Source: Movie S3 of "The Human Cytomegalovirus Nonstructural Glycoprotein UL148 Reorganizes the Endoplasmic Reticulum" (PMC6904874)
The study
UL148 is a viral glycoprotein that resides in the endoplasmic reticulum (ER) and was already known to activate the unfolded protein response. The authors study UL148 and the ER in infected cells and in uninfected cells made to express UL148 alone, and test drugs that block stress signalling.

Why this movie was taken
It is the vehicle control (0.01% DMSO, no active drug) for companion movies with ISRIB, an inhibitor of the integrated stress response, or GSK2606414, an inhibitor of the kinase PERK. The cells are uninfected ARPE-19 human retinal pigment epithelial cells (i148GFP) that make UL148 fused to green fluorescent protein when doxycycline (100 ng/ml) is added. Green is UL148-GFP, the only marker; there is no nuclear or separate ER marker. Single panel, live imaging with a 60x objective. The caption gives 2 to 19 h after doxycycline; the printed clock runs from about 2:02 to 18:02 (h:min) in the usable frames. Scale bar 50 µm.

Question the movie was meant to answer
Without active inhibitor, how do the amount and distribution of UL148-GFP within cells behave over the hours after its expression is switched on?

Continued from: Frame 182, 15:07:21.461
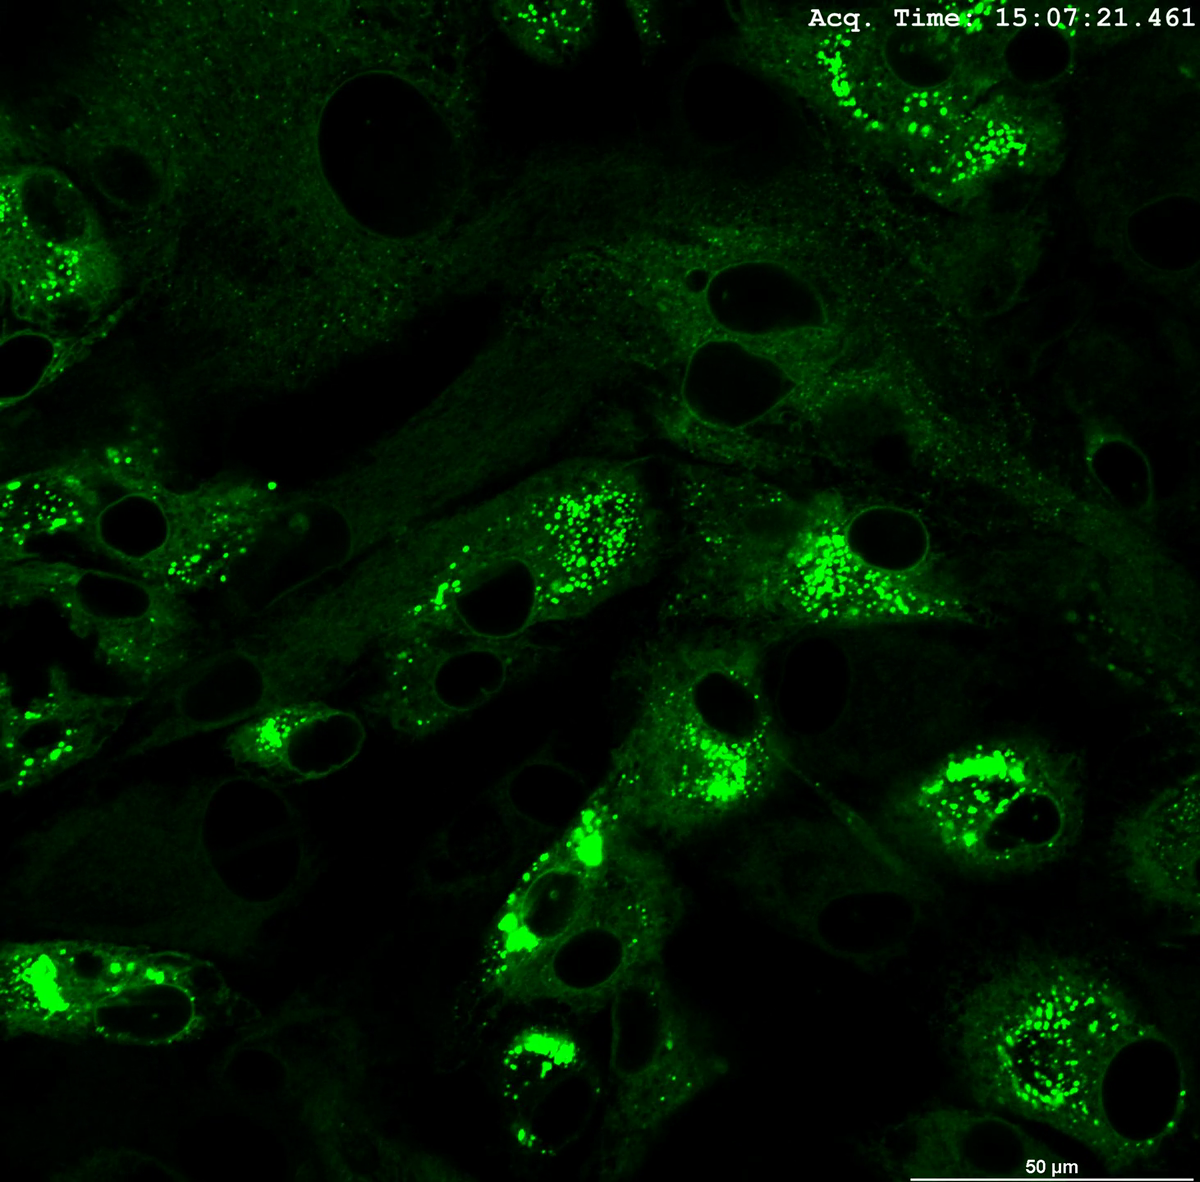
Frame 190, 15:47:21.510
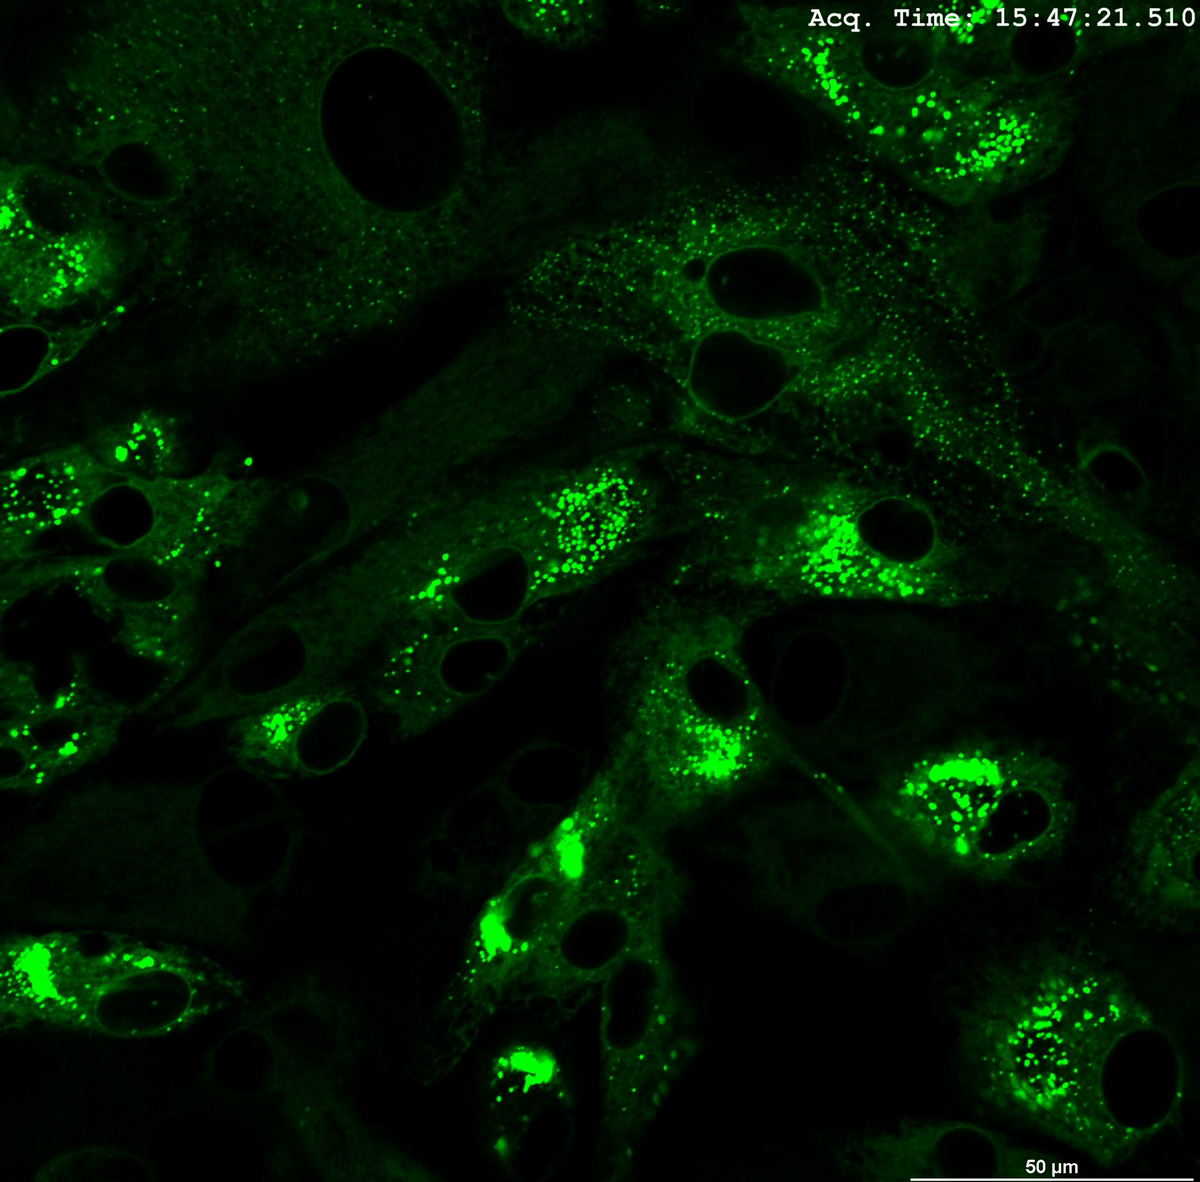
The large weak expresser around the paired nuclei carries its conversion from a mainly reticular UL148-GFP pattern to many small bodies close to completion. Its countable puncta nearly double between 15:07 and 15:47, including along the arm reaching toward the right edge, while the diffuse ER level holds steady. The gradual, cell-wide rise while neighbours stay similar makes focus alone unlikely. Bodies appearing at many scattered sites fit local nucleation throughout the ER, probably without transport from one source. A flat ER pool beneath growing bodies suggests that new synthesis now ends up in bodies. The perinuclear ER and rims stay labelled, so conversion is again partial.

Older bodies pack further: the narrow cell's two clumps lose many outlying spots and become compact, and the rounded cell's arc contracts into a denser mass. Fusion or cell shape change could explain this.

The strand beside the tapering cell persists, and small puncta appear at different places along it. Small bodies can therefore probably enter or move within it, while the large patch remains beneath the nucleus. General clearance is still absent.

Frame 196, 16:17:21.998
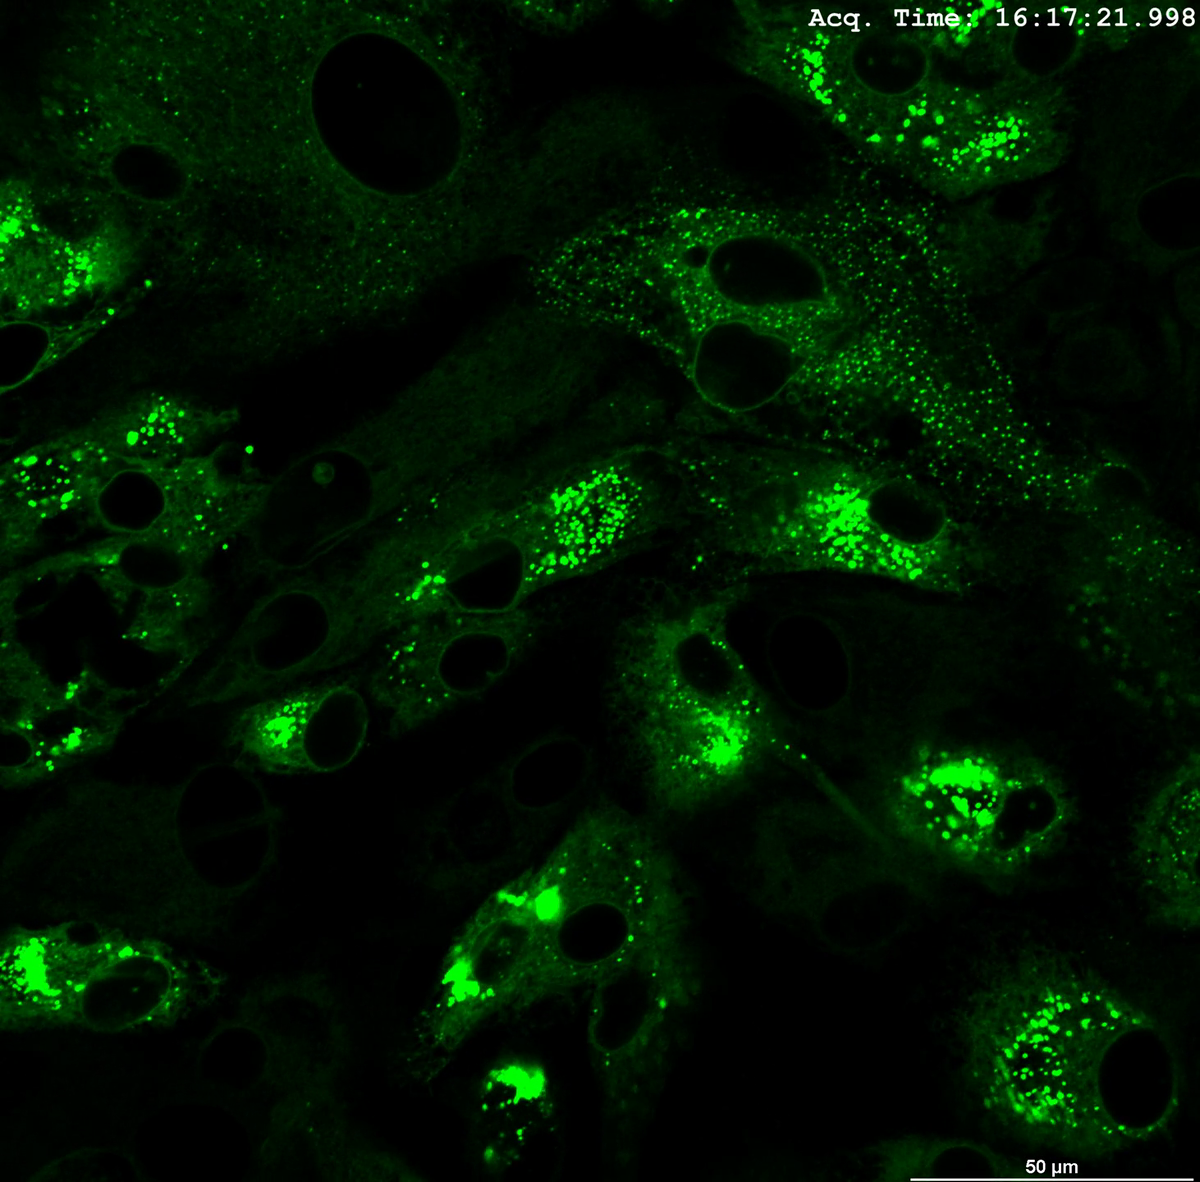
The narrow cell withdraws its upper extension and carries its packed UL148-GFP back with it. The upper clump moves toward the nucleus, mostly between about 15:57 and 16:12, while the labelled cytoplasm that reached the tapering cell retracts and a dark gap opens between them. The clump stays compact but trails a few spots, so it behaves as a cohesive load pulled along by cell shortening, probably through actomyosin contraction and the surrounding ER. Directed transport along microtubules could add to this.

The large weak expresser around the paired nuclei continues its late conversion: its puncta become brighter and more distinct against the cytoplasm, while perinuclear ER and rims stay labelled. Existing sites are therefore probably recruiting more UL148, although slight contraction of its edge may also concentrate them.

The strand beside the tapering cell persists, with puncta at changing places near its base while the large patch stays under the nucleus. The bodies still show no general clearance.

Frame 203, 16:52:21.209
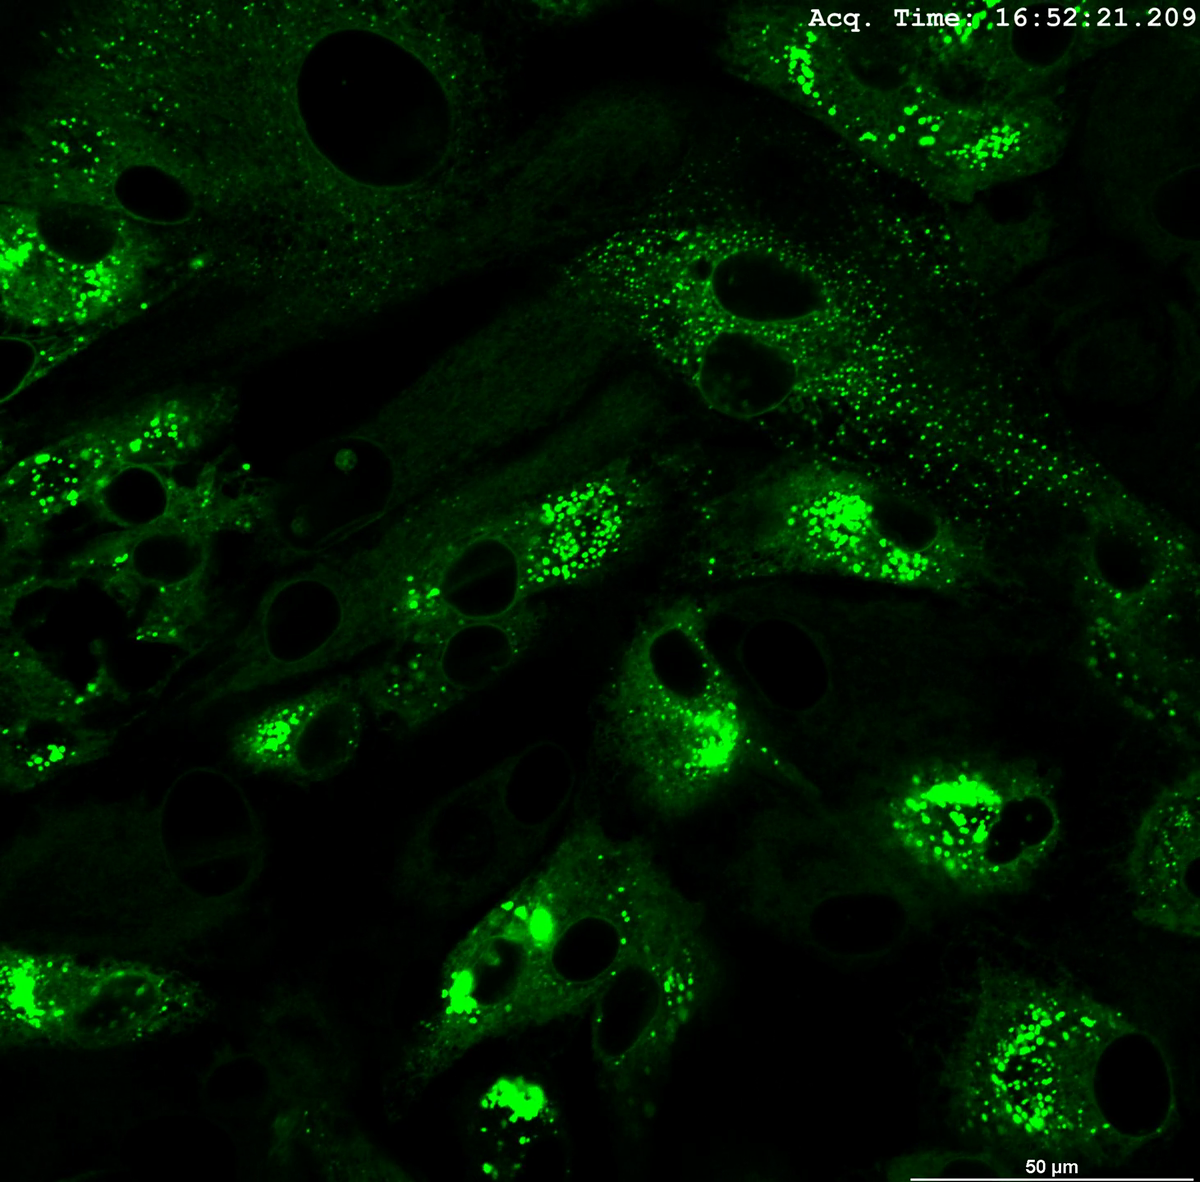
The tapering cell's side process now withdraws or thins while its UL148-GFP bodies stay put. The strand first shows a local swelling with a thinner far end near 16:27, then shortens to a stub by 16:42 to 16:52. A few puncta persist at its base and the large patch stays under the nucleus. Collapse of ER tubules as the process retracts is likely, though its far end may have left focus.

The rounded cell's formerly dim neighbour, with the indented nucleus below the narrow cell's broad neighbour, collects a new group of bodies beside that nucleus, growing gradually from about 16:32, so late recruitment or local gathering continues. In the large weak expresser, the number of puncta stays about level; they look coarser near the nuclei while those at its upper border thin out. Clustering, edge withdrawal and a changed optical section could all contribute.

A nucleus clears among puncta at the end of that cell's arm. The weak expresser near the right edge had its rimmed nucleus there before dipping out of section, so the arm's far part probably belongs to that neighbour. General clearance remains absent.

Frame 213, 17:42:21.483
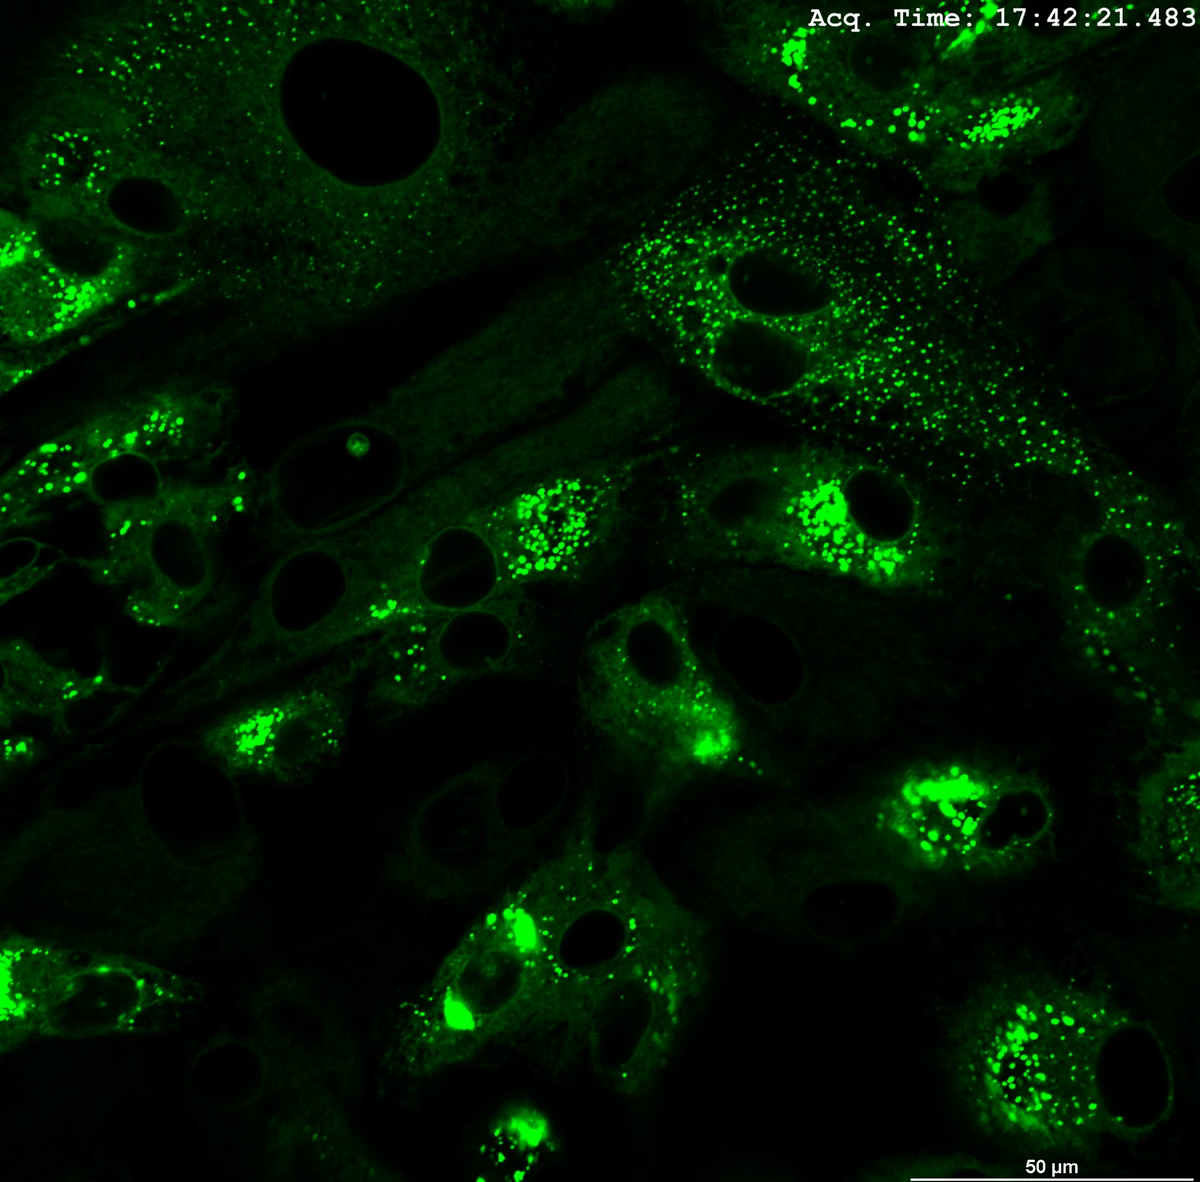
The cells diverge late in the course: most keep UL148-GFP in bodies, while the tapering cell's large patch shrinks. Its broad, bright mass dims from about 17:17 to a smaller remnant at the lower tip by 17:42, as scattered puncta between it and the nucleus become clearer. Neighbours keep bright bodies, so bleaching or a field-wide focus loss is unlikely. Loosening, local degradation or a change in that cell's height could each explain it, so clearance is not established.

In the large weak expresser, puncta stay bright against a diffuse ER signal that no longer rises, so conversion seems to have levelled off. Puncta also reappear across its upper side from about 17:27, so their earlier thinning there was reversible and probably reflected optical section or edge movement.

The narrow cell's clumps tighten into smooth, compact bodies, consistent with packing or partial fusion. In its broad neighbour, puncta now line the nucleus from about 17:32. The group beside the indented nucleus of the cell below spreads out or leaves focus, so that gathering was not stable.

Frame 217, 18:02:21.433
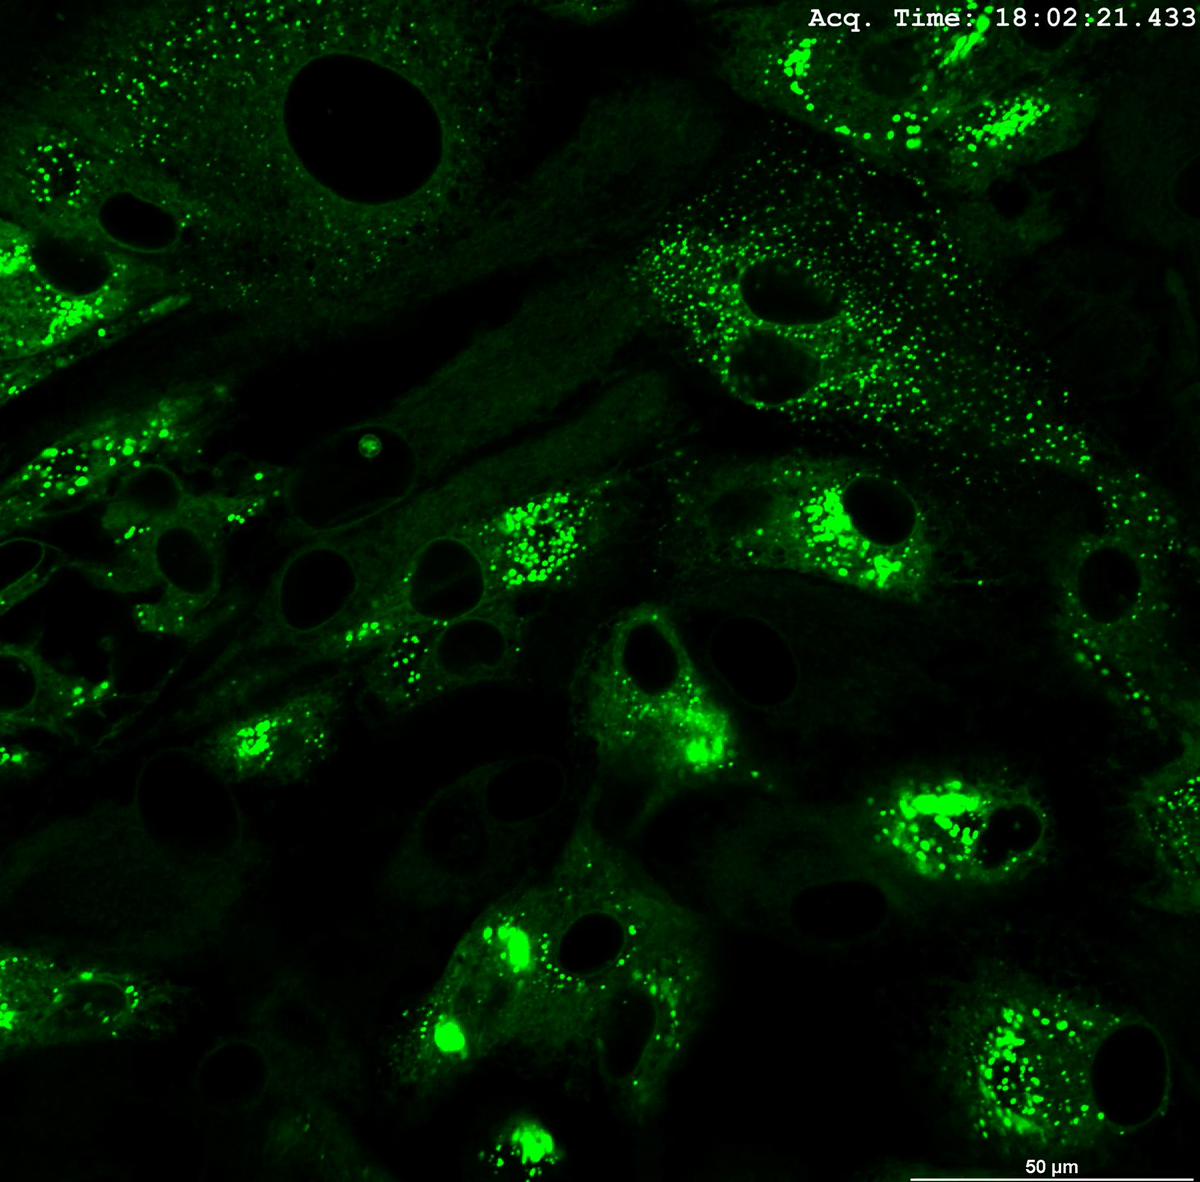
The tapering cell still holds a substantial UL148-GFP patch: its lower mass broadens again by 18:02, and signal around the nucleus strengthens. This partial return argues against the earlier shrinkage being simple degradation; loosening and repacking, or a change in cell height, fits better. The narrow cell's lower wedge rounds into a smooth, compact body, as tight packing or fusion would produce, while its nuclear outline blurs, so optical section may contribute. The lower-left cell's dense mass shrinks until about 17:52 and then holds. The cell is sliding toward the field edge, so the mass is probably passing out of view rather than being lost.

Most other cells change little, and the large weak expresser keeps its many small bodies. Over these 16 hours with no active inhibitor, accumulating UL148 shifts from a continuous ER pattern into scattered puncta, then often into larger, long-lived but rearrangeable bodies, with cell-to-cell delays and some ER labelling persisting. Signal across the field stops rising after about 15:45, while the bodies persist. Whether PERK or the integrated stress response drives this needs the inhibitor movies.

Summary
The doxycycline-switched gene keeps supplying UL148-GFP, which enters the ER membrane and first spreads through the reticulum and nuclear envelope. At 2:02 it is barely detectable and ER-like; by 3:02 it fills the same network more brightly. From about 4:07 to 5:07 the first cells gather it into small puncta. By 7:07 these enlarge while the reticulum fades in some cells, suggesting recruitment from the ER pool. Lagging cells follow: the elongated cell by about 7:42, the narrow cell's broad neighbour near 14:27, and the large weak expresser around the paired nuclei from about 14:45, mostly complete by 15:47. From about 9:22, older bodies pack into larger perinuclear groups. These stretch, loosen and re-form as cells change shape, and most survive to 18:02. Nuclear rims and some reticulum stay labelled in many cells, so conversion is partial. Local crowding or self-association of UL148 probably drives clustering, but the mechanism is not visible.

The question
Without active inhibitor, UL148-GFP rises from near-invisible and redistributes from a continuous ER pattern into scattered puncta, then often into large, long-lived bodies, at different times in different cells. The movie answers clearly for distribution: compare 2:02 (reticular), 8:17 (mixed), 12:07 (perinuclear clusters) and 18:02 (widespread bodies, including in late converters). For amount, signal across the field climbs until about 15:45 and then levels off, while the share held in bodies keeps growing; saturated bodies, focus changes and cell movement prevent exact totals or proof of clearance. It has no ER marker, so it cannot show whether the ER itself is remodelled. In the companion i159GFP movie the protein, presumably the rhesus virus homologue Rh159, which also resides in the ER (PMC5006984), also becomes bright yet stays mainly reticular to 18:02. GFP or ER loading alone is therefore an unlikely cause. Bodies also form in the companion GSK2606414 and ISRIB movies, so neither drug abolishes them; whether they delay or reduce them needs counts over many fields.

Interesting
1. Dim cells sometimes cluster UL148 before brighter ones, and the large weak expresser forms many dispersed bodies hours later. There the diffuse ER signal rises by roughly 70% between about 13:20 and 14:50, then holds steady while puncta multiply more than threefold by 15:47. A cell-specific threshold, set by ER volume, chaperones or stress state, could explain this. The timing is clear, the cause a guess. Test: track single-cell UL148 concentration with ER-volume and stress reporters, at several doxycycline doses.

2. Packed bodies can loosen: the narrow cell's clumps open by 13:22 and 14:37, then regroup, ending compact by 18:02. In the rounded and broad lower-right cells, bodies first ring a UL148-poor area beside the nucleus. They may be small membrane-linked units that later fuse or harden. Regrouping is fairly certain, their material state is not. Test: photobleaching, correlative electron microscopy, centrosome and Golgi markers, and microtubule or myosin inhibition.

3. UL148-positive lines, spots and a ring lie within nuclear outlines, such as the narrow cell's spots at 12:07 and 15:07. They may be nuclear-envelope infoldings. Similar spots appear in i159GFP cells, so they are probably not specific to UL148; I am moderately confident. Test: three-dimensional imaging with lamin and inner-nuclear-membrane markers, compared with uninduced cells.

